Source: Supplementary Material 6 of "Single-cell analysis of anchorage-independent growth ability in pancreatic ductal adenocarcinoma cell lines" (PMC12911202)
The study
The authors seed human pancreatic ductal adenocarcinoma (PDAC) cells as single cells into non-adhesive microwells and film them to compare growth without attachment among eight lines, five epithelial-type (PK-8, PK-45P, PK-59, PK-1, T3M-4) and three mesenchymal-type (PANC-1, KP4, MIA PaCa-2).

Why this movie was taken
It appears to be one of the time-lapse recordings of a single line; the caption and frames do not say which line. One panel, greyscale transmitted light, with no fluorescent marker described. The field is an array of microwells, each 50 µm in diameter and depth, with holes at the bottom and an MPC-polymer coating that prevents attachment. Wells share medium but their walls separate the cells; many wells are empty. 10x objective, one image every 15 min; the printed clock runs from 0h00m to 61h00m. No drug treatment is described. The authors excluded cells that left their well or were joined by another cell.

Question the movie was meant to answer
What does each single cell do over about 60 h without attachment, and does the number of cells in its well change?

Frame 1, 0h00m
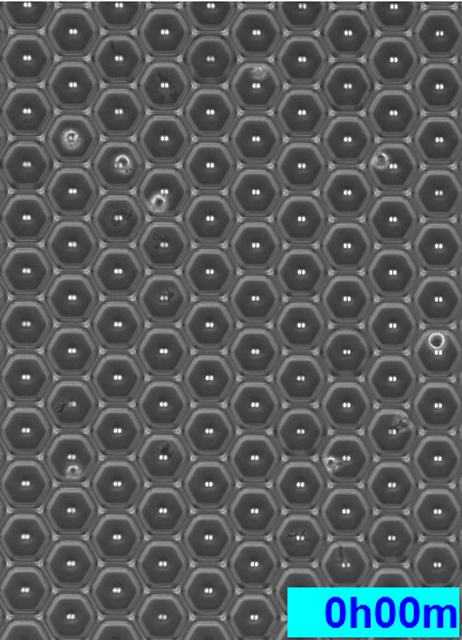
Each object of interest here is a single pancreatic ductal adenocarcinoma cell that has been deprived of a surface to hold. Normally, integrins bind matrix and, through FAK and Src, support PI3K-AKT and ERK signalling, which lets an epithelial cell survive and pass G1; in other epithelia, loss of that input triggers anoikis. Carcinoma cells often bypass this requirement, for instance through oncogenic KRAS, which is common in PDAC. The MPC polymer blocks protein adsorption and hence adhesion, and the well walls also prevent cell-cell contact, so any division must come from one cell's own capacity, with shared medium as the remaining link.

At the start, roughly eight wells hold a cell-like body, most of them rounded with none visibly spread, as expected when cortical actomyosin tension is not opposed by adhesions. The cells already differ: one near the right edge is smooth and sharply refractile, which suggests an intact membrane, while one at the upper left is broader and granular, and others carry small protrusions or attached fragments, possibly blebs or debris. Some of the granular ones may be stressed or dying after dissociation, but without a viability marker this is a guess. The faint dark material in other wells is probably debris. No division can be judged yet.

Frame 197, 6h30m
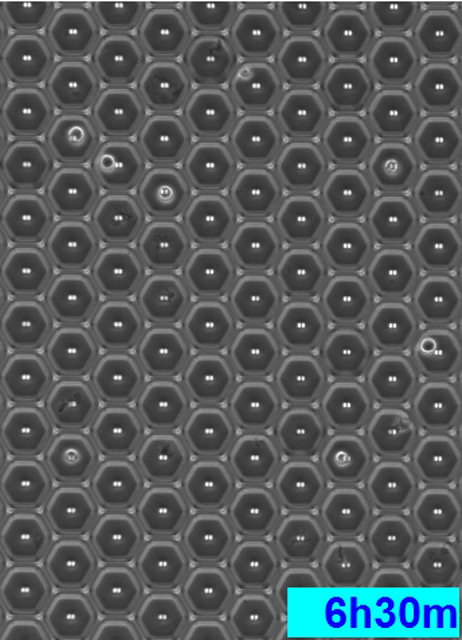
Most of the detached cells are settling into smooth spheres, and none has divided: the same eight wells each still hold one body. Most of the change comes early. The granular upper-left cell, its two ragged neighbours and the two lower cells are already rounder and more sharply outlined by 1h00m, which weakens my earlier guess that the granular cells were dying. Probably blebs left from dissociation retract as actin and myosin reassemble a continuous cortex under the membrane, whose tension rounds a cell with no adhesions to pull against it; cells settling into focus could add to the effect. The upper-right cell recovers less well: it looks rounder at 3h00m, then turns granular and beaded again and is still uneven at 6h30m, so it may be blebbing or stressed.

The cells also shift within their wells. The first upper-left cell and the two lower cells leave the wall side for the well centre between about 4h and 6h30m, and since none spreads, passive drift is the simplest reason. The small, dim cell near the top stays poorly defined and may be damaged. Intact outlines suggest early survival, not growth, and 6.5 h is only a fraction of a typical cancer-cell cycle, so the absence of division says little yet.

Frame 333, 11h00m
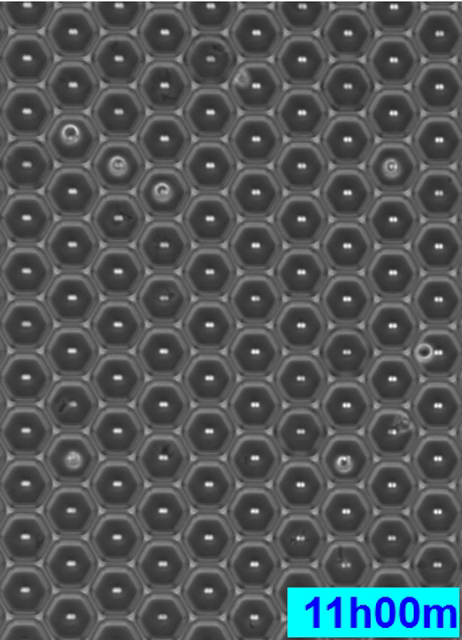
The cells remain in a non-dividing, mostly rounded state: each of the eight occupied wells still holds one body at 11h00m, and none shows a cleavage furrow or a lasting pair of daughters. Survival without attachment and progress through the cycle are separate abilities. These cells could be moving through G1 or S phase, paused for lack of integrin-dependent cyclin D1 induction, or still recovering from dissociation, and transmitted light cannot tell these apart.

The second upper-left cell moves from its well wall to the centre by 7h15m and then stays near there, while the right-edge cell remains beside its wall. Neither visibly spreads, so passive settling or drift explains this better than crawling. The upper-right cell is still the least settled of the well-outlined cells, with a granular rim and a small bulge at 8h00m that is gone by 8h15m, as expected of a bleb over a weak cortex. The small cell near the top stays irregular and poorly outlined, which keeps damage likely but unproven. The softer outlines of several other cells from about 9h30m are not evidence of decline, because the well holes blur too, indicating focus drift.

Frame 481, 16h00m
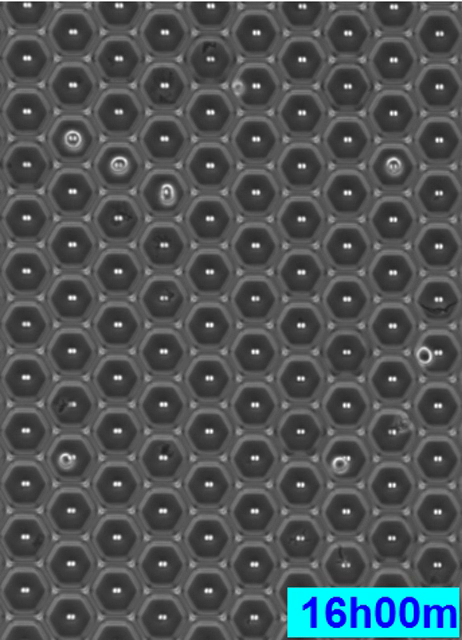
Three of the eight cells probably enter cytokinesis without attachment, all within about two hours, but none keeps a visible pair of daughters. The first upper-left cell is a single sphere at 14h00m, two joined lobes at 14h15m and 14h30m, and one outline again at 14h45m. The second is two-lobed from 14h00m to 15h00m and elongated at 15h15m. The third is slightly oval at 15h00m, two-lobed from 15h15m to 15h45m and still elongated at 16h00m. An actomyosin ring constricting between separated chromosome sets would give this waist. In the clearest view of the second cell, at 14h45m, the lobes match in size and each is about three-quarters as wide as the single cell seen an hour later, close to the 79% expected if a sphere is halved by volume. A large bleb could mimic this, but matched lobes in three cells argue against it.

The lobes then come back together, either because the furrow regresses, leaving a binucleate cell, or because the daughters press tightly together in the well. Division at 14 to 15 h shows that mitosis can start without attachment; it does not show that these cells passed G1 after detachment. The other four well-outlined cells remain undivided, and the small cell near the top is still poorly defined.

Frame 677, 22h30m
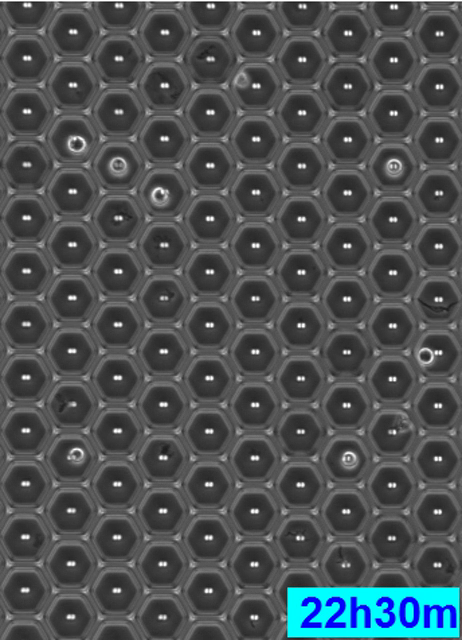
The three cells that had formed two lobes now behave as single bodies, so cytokinesis probably started in each but was not completed. The third upper-left cell, still elongated at 16h00m, rounds up by about 16h30m, and all three keep one outline as they shift in their wells up to 22h30m. Each is about as wide as before its two-lobed episode; a single daughter hiding the other would look about a fifth narrower. Furrow regression into a binucleate cell therefore fits best. In detached non-transformed fibroblasts and epithelial cells, cytokinesis stalls at a late stage for lack of integrin signals, and a regressing furrow leaves two nuclei in one cell, while oncogenic HRas can restore division (PMC6702736). Tightly compacted daughters remain possible: in another recording from this study a two-lobed cell closed to a nearly round outline for about three hours and then reopened.

The first and third cells later carry small irregularities on their rims, and the third has a knob at 22h30m. These are probably blebs, where actomyosin pressure pushes membrane off a weak cortex, although attached debris could look similar. Their outlines stay intact, so this is not evidence of apoptosis. The lower-right cell stays at its well centre from about 17h while the lower-left one wanders, consistent with passive drift. The dim top cell remains poorly defined.

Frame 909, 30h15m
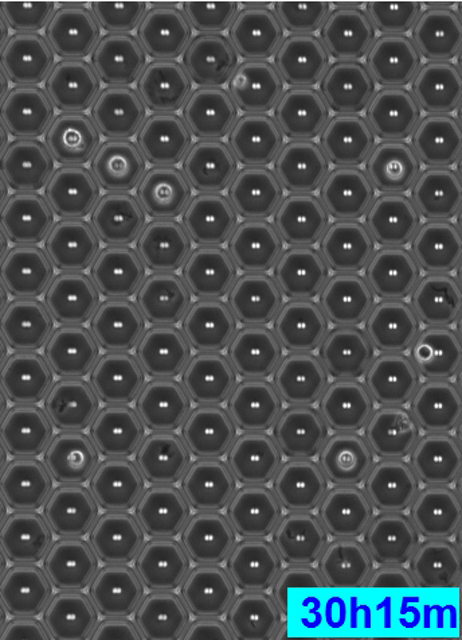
The three cells that had been two-lobed now enlarge as single bodies, so survival continues and probably growth too, still without a gain in cell number. Between 17h and 30h the first, second and third upper-left cells widen by roughly 7 to 10% across the whole bright outline, and somewhat more at the rim itself, while the right-edge cell's rim keeps the same width, so focus drift alone does not explain it. The upper-right and lower-right cells widen by a similar amount without any two-lobed episode, so enlargement is not specific to failed division. Biomass growth without division would do this; swelling would look the same.

The cells differ in how quiet their surfaces are. The third upper-left cell loses its knob by 23h45m and is a smooth sphere near its well centre from about 25h, which favours a retracted bleb over firmly attached debris. The first keeps a beaded, changing rim throughout and shifts within its well. It is probably blebbing repeatedly, as myosin-driven pressure meets a cortex without adhesions. Bleb cycles usually last a minute or so, too fast to resolve at 15 min intervals. With no fragmentation, apoptosis is not the favoured reading.

The second and right-edge cells keep smooth rims. The dim top cell is now a small, faint round body, still possibly damaged.

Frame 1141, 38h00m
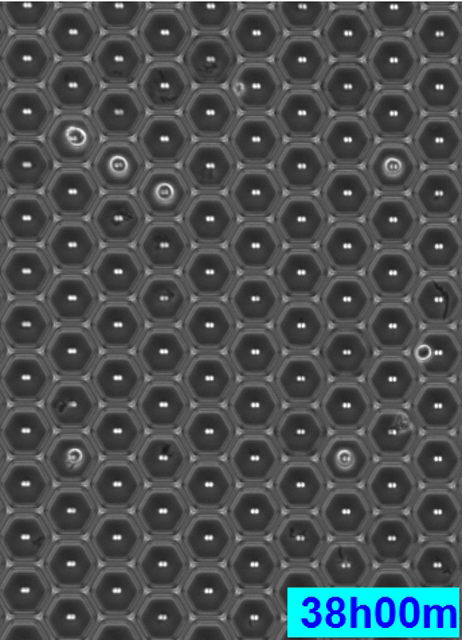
The isolated cells still do not gain in number by 38h00m: each of the eight occupied wells holds one body. They are not simply quiescent, though. The first three upper-left cells go on widening, by roughly 4 to 8% since 30h, while the right-edge cell's rim stays the same width. If this is growth, some cells accumulate mass without completing a division, which would mean that the block lies at division, or at entry into the next one, more than at biosynthesis.

The first upper-left cell remains the active one. Its rim is uneven for most of the interval, becomes angular by 35h30m, and the cell is oval at 38h00m, with no furrow or second outline. Continuing cortical contraction and blebbing probably explain this. Early mitotic elongation or swelling of a damaged cell is possible, but without a furrow, shape alone does not show division.

Its two neighbours and the right-edge cell stay close to round, implying a stable cortex. The lower-left cell has a thin, dark, irregular fragment beside it at 38h00m that was absent 15 min earlier, so passing debris is likelier than a bleb. The dim top body stays far smaller than the others and wanders within its well, so it is probably a dying cell or a remnant.

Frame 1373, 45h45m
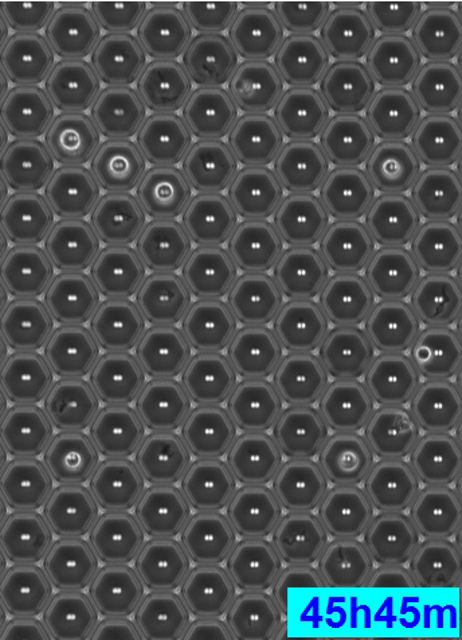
The second upper-left cell deforms for about four hours while the well-outlined cells remain undivided at 45h45m. It is nearly round at 39h15m, then lopsided from about 39h45m to 43h45m, with its clear interior pushed to one side that changes position within the well, and round again by 44h00m. Local cortical weakening and myosin-driven bulging could cause this, with repeated blebs likelier than one lasting hours. Because this cell went through a two-lobed stage at about 14h, a compact pair or a binucleate cell trying again to divide is also possible, but no furrow or second outline appears.

The first cell loses its oval shape by 40h30m, turns angular around 43h15m and rounds up again, which argues against its elongation having been the start of a successful division. Recovery of a smooth outline in both cells suggests a working cortex rather than apoptotic collapse. The third cell stays smooth.

The dim top body breaks up: its faint rim is still present at 43h00m, is granular at 44h00m, and by 45h00m only scattered fragments remain. Loss of the boundary after long shrinkage fits the late lysis of a dying cell, although no death marker confirms it. The lower-left cell has lost the fragment beside it, consistent with displaced debris.

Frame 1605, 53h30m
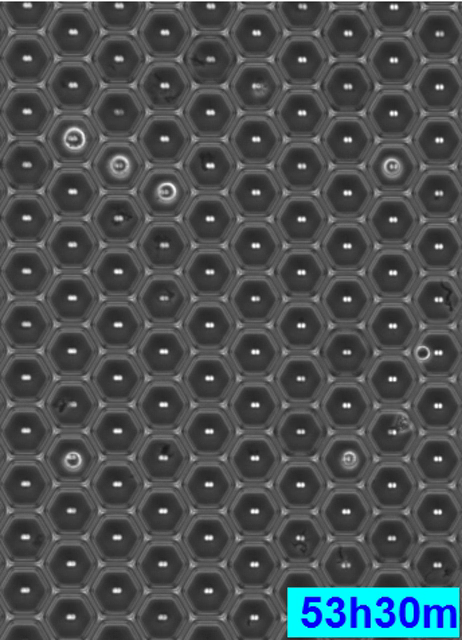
The first upper-left cell again shows the most cortical activity, and no cell gains a second outline by 53h30m. It bulges repeatedly from about 46h45m, is angular at 48h15m and pear-shaped at 49h15m, opens into a tapered bulge toward the well wall at 50h45m to 51h00m, and is round again by 52h00m, with a brief point at 52h30m. Actomyosin contraction probably pushes cytoplasm through a weak patch of cortex, which then reassembles and pulls the bulge back. The recovery argues against a final apoptotic collapse, and no furrow appears. The cell also keeps enlarging: its rim is now about 35% wider than soon after its two-lobed episode, while the right-edge cell's rim has narrowed by about 8%, so focus does not explain the difference. Growth of a cell that failed to divide would fit, as would swelling.

The second cell's rim is uneven from 47h00m until about 51h00m, then evens out, while the long-quiet third is mildly oval at times around 50h to 51h, so cortical quiet is not a fixed trait of either cell. The right-edge cell stays smooth. The diffuse top body never regains a rim, which strengthens the reading of a degrading remnant.

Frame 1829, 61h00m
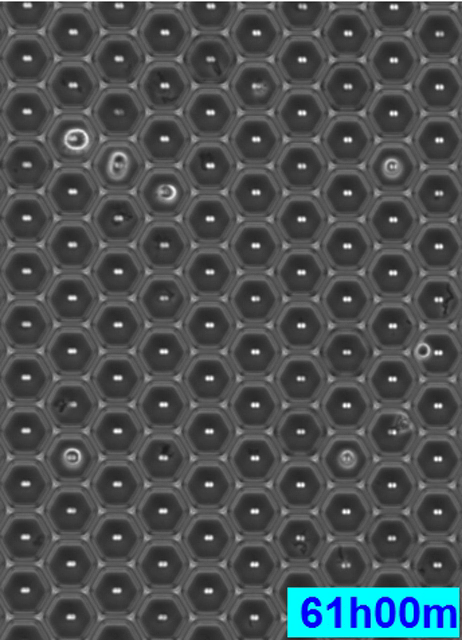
The detached cells end the movie without a confirmed lasting division: seven wells hold one closed or nearly closed body, and the top well only the diffuse remnant. The main change is in the second upper-left cell, which lengthens gradually, from slightly oval at 56h00m to clearly elongated at 58h15m, and from about 59h is over 1.5 times as long as wide. Its interior looks divided into two unequal compartments, but the bright well holes lie across its middle and could create that partition. A late second division, or a tightly joined pair left from the two-lobed stage at about 14h reopening, is possible; anaphase and furrowing usually take well under an hour, and no deep cleft appears. Slow cortical polarisation, with contraction at one end pushing cytoplasm toward the other, is as good an explanation.

The first cell keeps alternating between oval, angular and rounder shapes and is now the widest cell. The third's rim becomes a one-sided crescent from about 57h15m and narrows, probably a bulge, tilt or shrinkage. The lower-right cell also narrows and loses its clear ring after about 53h, so it may be declining. The right-edge, upper-right and lower-left cells barely change. Over 61 h, survival and enlargement have outlasted any demonstrated proliferation; arrest, failed cytokinesis and very slow cycling may all contribute.

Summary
Carcinoma cells that lose their substrate lose integrin-FAK signalling. Many tolerate this through oncogenic signals, but survival, growth and division can separate. Here, eight wells held one cell-like body each at 0h00m. Most became clean, rounded cells over the first hours, probably as the cortex recovered from dissociation; the upper-right cell stayed granular until about 12h. The eighth, near the top, shrank to a faint body by 30h15m and broke up between about 43h and 45h.

Between 14h00m and 16h00m all three upper-left cells became two-lobed, for two, five and three consecutive images, and then rounded into single bodies of about their earlier width. Cytokinesis that began and regressed is the most likely reading. Afterwards they enlarged. The first widened by about a third or more from 17h to 60h and kept turning oval or angular; the second deformed at about 40h to 44h and was elongated from 58h15m; the third widened until about 48h and then narrowed. Actomyosin contraction and blebbing probably drive the shape changes. The right-edge cell stayed smooth and slowly narrowed. An intact outline alone does not prove that the quiet cells are alive.

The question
The movie answers this partly. Cell number is the clearer part: no well shows a lasting gain, and the top body degrades. But three of the seven well-outlined cells probably tried to divide, so failure to increase in number here is not the same as failure to enter mitosis. In detached non-transformed cells cytokinesis stalls late without integrin signals, and oncogenic HRas can restore it (PMC6702736); a similar adhesion requirement is a reasonable guess for these cells. A compact pair cannot be excluded: in one companion recording from this study a divided cell stayed visibly double for more than 30 h, but in another a two-lobed cell looked nearly round for about three hours before reopening. Cell fate is less clear, since transmitted light cannot separate arrest, slow cycling and quiet death. Seven cells of an unidentified line, without an attached control, cannot establish that line's anchorage-independent growth ability.

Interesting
First, three neighbouring cells went through two lobes and back within about two hours. I am fairly sure of the shapes and moderately sure that they are failed divisions, because in the clearest view the lobes match in size as expected of a halved cell. Close timing may be chance or a shared start at seeding. A histone reporter with a membrane dye, imaged in three dimensions, would count nuclei.

Second, the first cell's continuing enlargement, to more than twice its apparent volume if it is spherical, fits growth after failed cytokinesis. Several cells without a two-lobed episode also widened, but less, and the right-edge cell narrowed by about a tenth. I am confident of the widening, not its cause; swelling is possible. Mass measurement by quantitative phase imaging would separate the two.

Third, the second cell's elongation lasts nearly three hours to the end of the movie without adhesion, which could reflect cortical polarisation, a reopening pair or a second division. Confidence is moderate for the shape and low for the mechanism. Myosin and cell-cycle reporters, with longer filming, would distinguish them.

